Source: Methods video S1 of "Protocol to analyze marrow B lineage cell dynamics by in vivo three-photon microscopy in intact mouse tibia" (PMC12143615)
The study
The authors describe how to image B lymphocytes in the marrow of living, anaesthetised mice through the intact cortical bone of the tibia, using three-photon microscopy at 1650 nm, and how to denoise, segment and track the cells.

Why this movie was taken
It is the example time-lapse for the tracking analysis. The mouse is a CD19:LSL-tdRFP fate-mapping reporter; magenta is tdRFP fluorescence in B lineage cells (B cells and plasma cells, not coloured separately here). The view is a single-panel 3D rendering of a marrow volume about 400 × 400 µm across and 30 µm deep (41 µm in one passage), denoised with a trained Noise2Void network. The thin coloured lines are cell tracks, apparently coloured by time according to the bar labelled Time. One 3D stack every 30 s for 60 min; clock printed in the frames. Scale bar 50 µm.

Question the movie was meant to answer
How, if at all, do individual B lineage cells in unperturbed tibia marrow move over one hour, and do cells differ in this?

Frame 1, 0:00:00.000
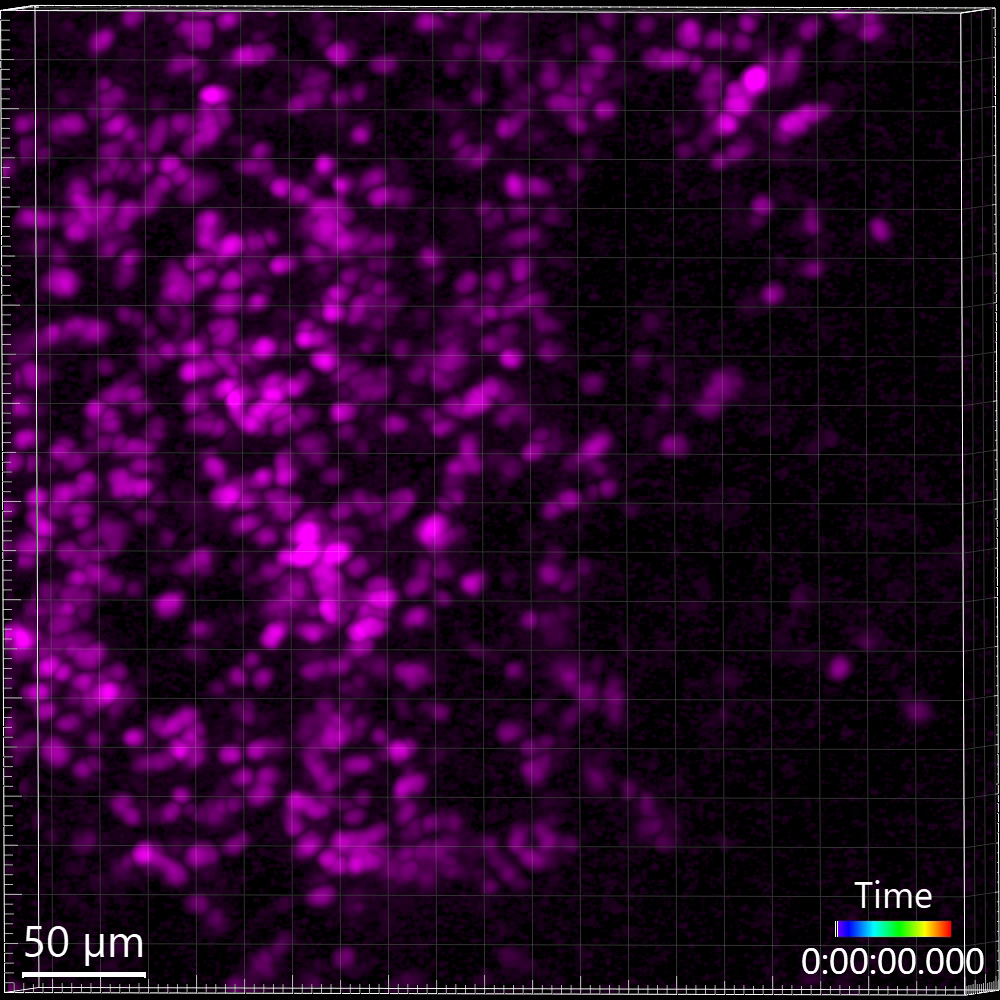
The marrow holds B lineage cells at many stages, from B cell precursors to mature recirculating B cells and long-lived plasma cells, packed among unlabelled blood-forming cells, stroma and sinusoids. CD19-driven recombination switches tdRFP on permanently, so plasma cells stay labelled even after they lower CD19. From other work, CXCL12 from stromal cells acts through CXCR4, and with VCAM-1 binding to VLA-4, to hold these cells in niches; weaker retention and sphingosine-1-phosphate signals help B cells leave through sinusoids. The next hour tests whether cells in undisturbed marrow crawl, pause or stay anchored, and whether neighbours differ.

At the start, the labelled cells are unevenly distributed: hundreds crowd one side of the volume, many in contact, while few lie scattered across the other. Most are compact and roughly 8–10 µm wide, as expected for lymphocytes, though some are elongated. The brightest, some larger, may include plasma cells, but brightness also depends on depth and overlap in this projection, so it cannot identify them. The dark gaps probably contain unlabelled marrow cells and vessels; the sparse side could be a large vessel, bone or poorly sampled tissue. No tracks exist yet, so elongation only hints at motility.

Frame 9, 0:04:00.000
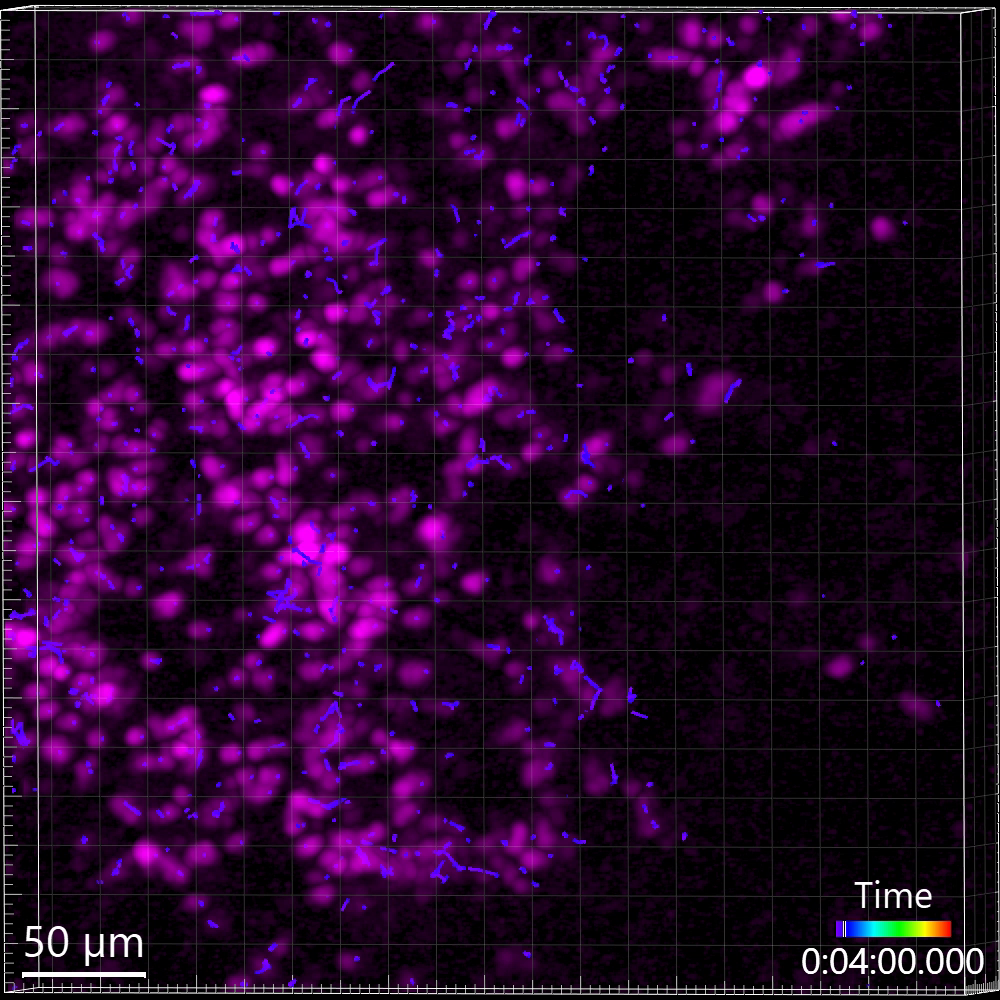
The B lineage cells already differ in behaviour: most hold position while a few crawl through the marrow between them. The clearest movers are two labelled cells in a gap on the crowded side. They travel side by side past fixed neighbours, covering about 11 and 9 µm in four minutes, or 2–3 µm/min, at a pace that fits amoeboid crawling driven by actin and myosin. Their shared route suggests a common path, perhaps along stroma or a vessel, though neither is labelled.

Elsewhere the brightest cells and dense clusters shift by less than 1 µm, and most tracks are dots or short wiggles, consistent with tethered cells jostling in place. They are probably held by CXCL12 and VCAM-1 niche signals, and the movers may be less firmly held, but the shared label cannot say which are plasma cells.

Other tracks reach 15–25 µm along the sparse region's border and in the crowd. Crowding invites linking errors there, so a long track counts as crawling only where a cell visibly travels with it. Tracks are drawn slightly beside their cells, likely a rendering offset.

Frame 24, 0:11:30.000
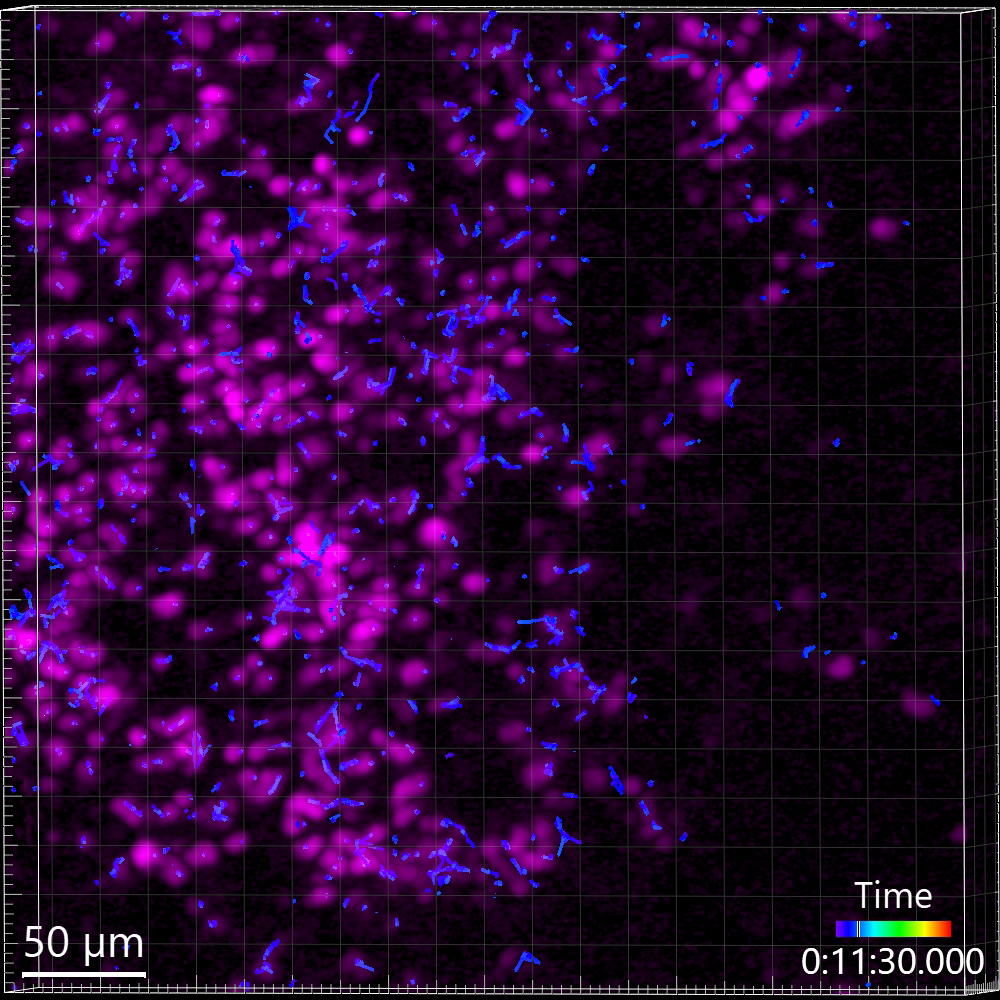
Two crawling B lineage cells vanish from the marrow, one after the other. They had moved about 20 µm along neighbouring paths since the start, slowing to roughly 1–2 µm/min before a last short advance. One is present at 10:00 and gone at 10:30; the other, within about 15 µm of it, is present at 10:30 and gone at 11:00. Both go from near full brightness to background within one 30 s interval, while the cells beside them stay. Crawling out through the bottom or top of the volume at their earlier pace should have dimmed them gradually, so being swept away in a vessel is a plausible guess. With no vessel label, a fast move in depth remains possible.

Most other cells keep their places, as expected if niche adhesion resists their own small protrusive movements. Bent, tangled strokes of about 10–25 µm gather along the sparse region's border, where nearby bright clusters barely shift; crowding can create these falsely.

The two vanished cells leave their tracks behind, and the oldest segments have begun to disappear, so tracks show only recent minutes and outlast the cells that made them.

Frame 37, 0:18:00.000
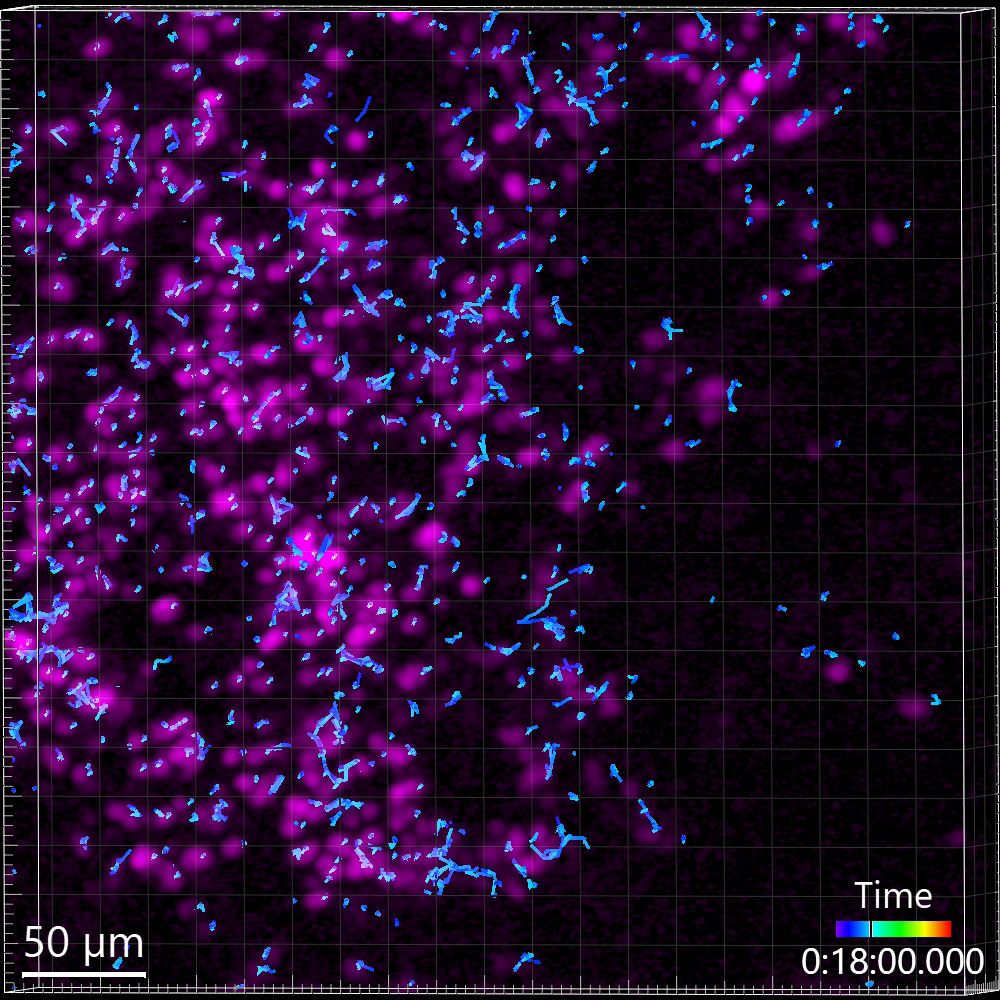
The B lineage cells stay mostly anchored, and the largest common movement is a sudden shift of the marrow itself. Between 17:30 and 18:00 every region, from the crowded side to the isolated cells, moves together by about 2 µm, while over the preceding six minutes the population had moved less than 0.5 µm. Many track dots stretch into parallel dashes at once. A sustained jump within 30 s fits a small change in leg or body position, not crawling. The cells dim by about 6% in the same step, so the volume probably also shifted in depth; bleaching would have been gradual, and the dimming is not evidence of cells leaving.

Bright clusters and isolated cells keep their spacing through the jump, so they move as part of one tissue and niche attachment probably outlasts brief protrusive movements.

Along the sparse region's border, a few paths of 20–30 µm hook or branch. One gains roughly 25 µm but may join a neighbouring track, and no labelled cell there clearly travels that far, so these are weak evidence for crawling.

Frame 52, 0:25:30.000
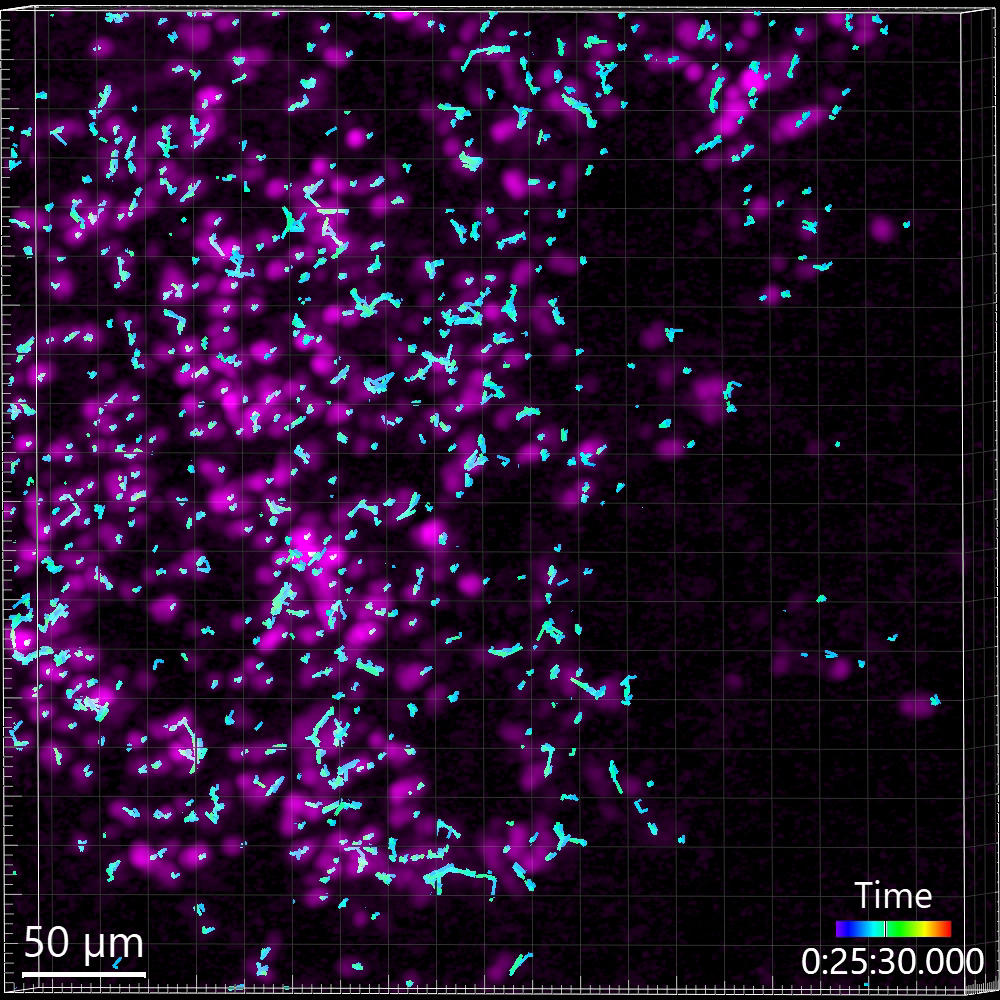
The B lineage cells stay largely in place, and most of the fresh-looking track movement still records the marrow's jump at 18 minutes. Short wiggles across the whole volume, including those beside isolated cells, remain aligned with that jump because tracks keep about ten minutes of history. The tissue meanwhile creeps back by only about 0.8 µm, slowly and as a unit, as expected of a leg or marrow settling.

Many hooks and tangles are redrawn in the same place with newer time coding, including a roughly 25 µm arc at the lower edge of the crowded region. The cells visible there, some of them elongated, keep their positions, so a tracker swapping identities between stationary neighbours is likelier than a cell pacing the same route. Cells shuttling within a small space, below what this crowded projection resolves, remain possible.

New strokes of about 10–20 µm appear elsewhere, one beside the anchored bright cluster near the sparse region, whose cells also stay put. A few faint cells appear or fade on the sparse side, which could be movement or a shift in depth.

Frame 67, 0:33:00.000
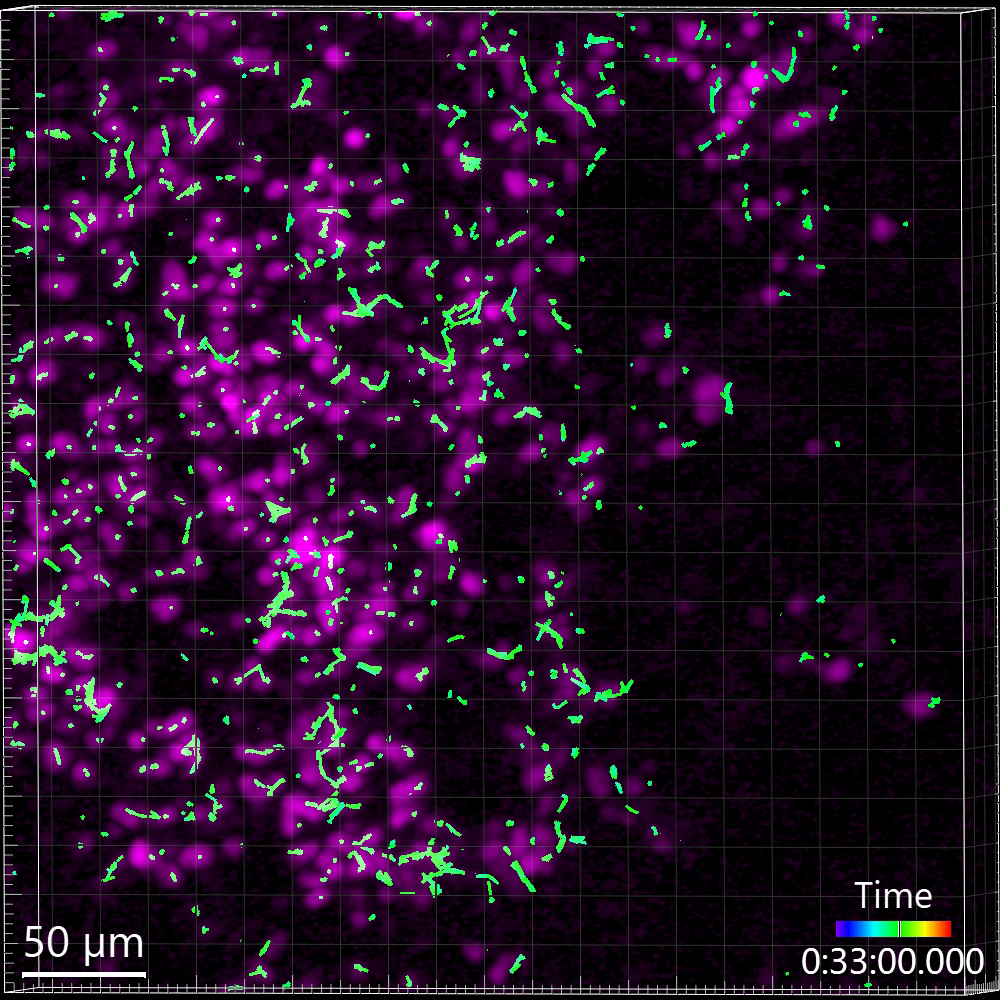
A labelled cell arrives abruptly in the marrow as most of its neighbours stay anchored. It is absent at 32:30 and stands bright at 33:00 in a dark space beyond the crowded region's lower edge, next to an elongated cell that has not moved. A crawling cell would have been seen approaching or brightening, so it may have been carried in by flow and caught, or shifted quickly in depth. Among the crowded cells, another becomes distinct at about 31:30 and slides a few µm past fixed neighbours, probably by crawling.

The short wiggles shrink to near-dots at about 28 minutes, when the jump at 18 minutes leaves the ten-minute track history. The population moves only about 0.3 µm over this interval, so the dots show how little most cells move by themselves.

Bent paths of about 15–30 µm still build near the sparse region's border, and a hook forms beside the anchored cluster across it. The cells beneath keep their places, and some loops are redrawn with almost the same shape, making identity swaps between stationary neighbours likelier than bursts of crawling.

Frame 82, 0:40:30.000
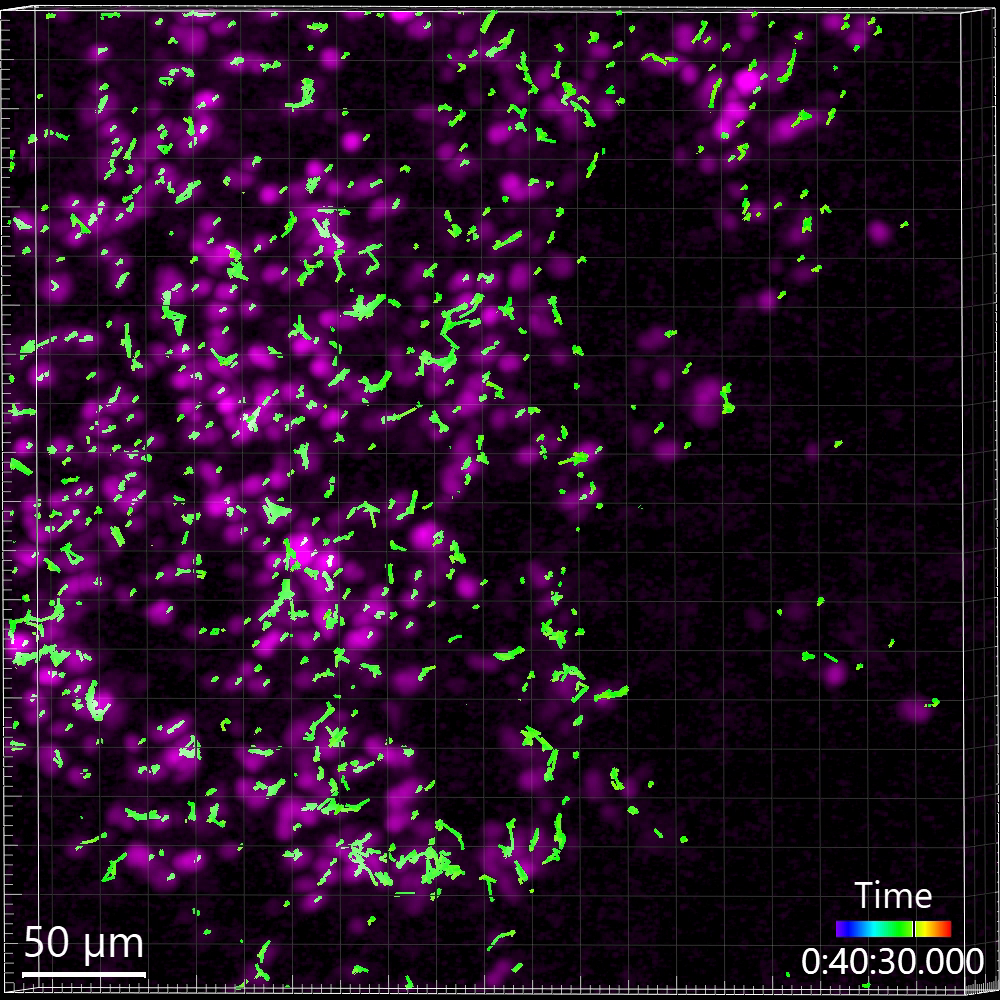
Individual B lineage cells crawl and disappear while the rest stay anchored, and the marrow jumps once more. The cell that arrived at 33 minutes beyond the crowded region's lower edge moves about 12 µm in six minutes, roughly 2 µm/min, along a curved route that its track follows. This is clear amoeboid crawling by a single cell. Among the crowded cells, the one that became distinct at 31:30 has slid about 5 µm when it vanishes between 35:00 and 35:30, falling from full brightness to background while its neighbours remain. It may have entered a vessel or moved quickly in depth.

Between 39:30 and 40:00 the whole tissue jumps by about 2.4 µm, and many track dots stretch into parallel dashes. The movement is as large for isolated cells as for crowded ones, takes less than 30 s and persists, so a change in leg or body position is likelier than slow settling. A small dimming in the same step suggests some depth shift too.

Longer paths along the sparse region's border lie over cells that keep their places, and the earlier 30 µm path collapses into a tangle, as expected if linked identities break apart.

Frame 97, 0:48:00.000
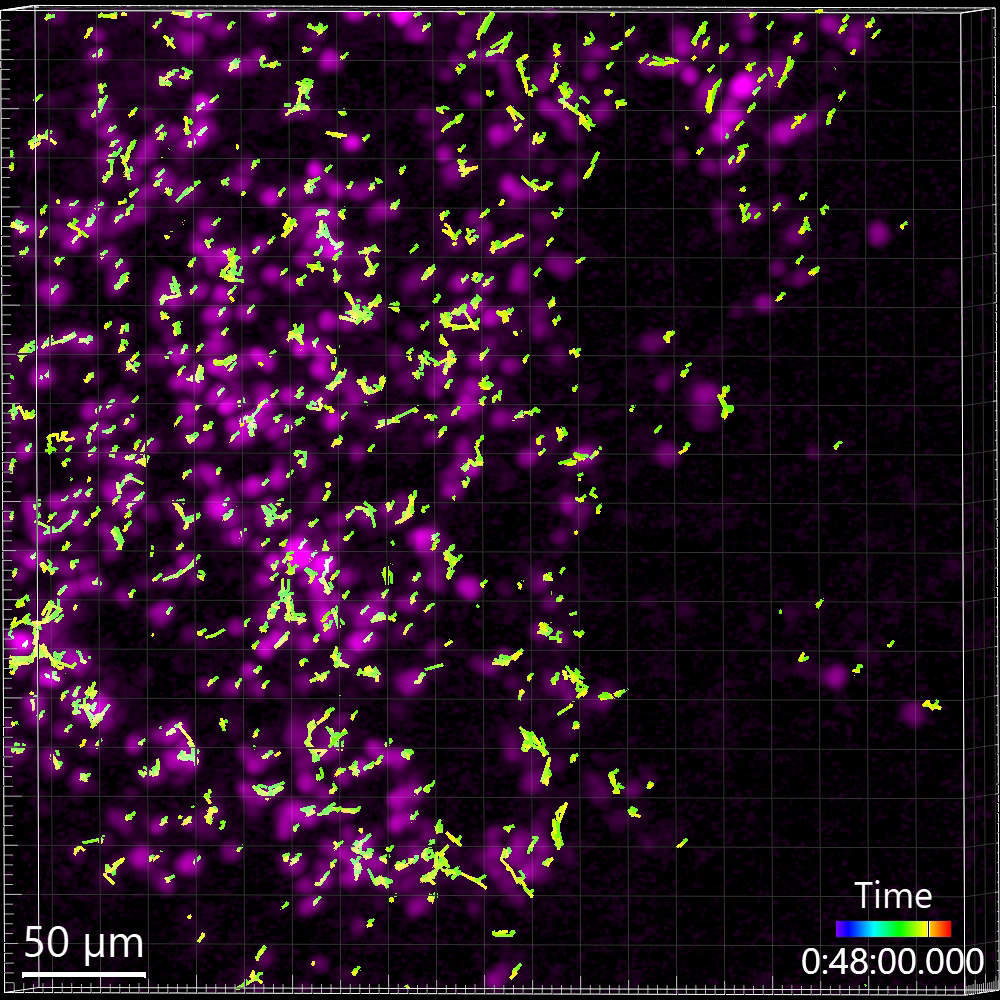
The B lineage cells remain mostly anchored, but a few visitors leave abruptly. The cell beyond the crowded region's lower edge, having arrived and crawled, stays nearly still for several minutes and then vanishes between 47:00 and 47:30, about 14 minutes after it appeared. A cell in a small group at the sparse region's border vanishes between 43:00 and 43:30 while its neighbours stay. Arrival, crawling, a pause and sudden loss would fit a lymphocyte adhering in a sinusoid and being released into flow, but no vessel is labelled and fast movement in depth would look alike.

Deep in the crowded side, a blurred cell or pair slides about 10 µm toward fixed neighbours by 48 minutes, a visible case of crawling at a little over 1 µm/min.

The parallel dashes persist because the jump at 40 minutes is still within the track history. The tissue also begins another shift, about 0.9 µm between 47:30 and 48:00. Straight strokes of about 20 µm at the crowded region's lower edge are weaker evidence for movement, because closely packed cells invite linking errors there.

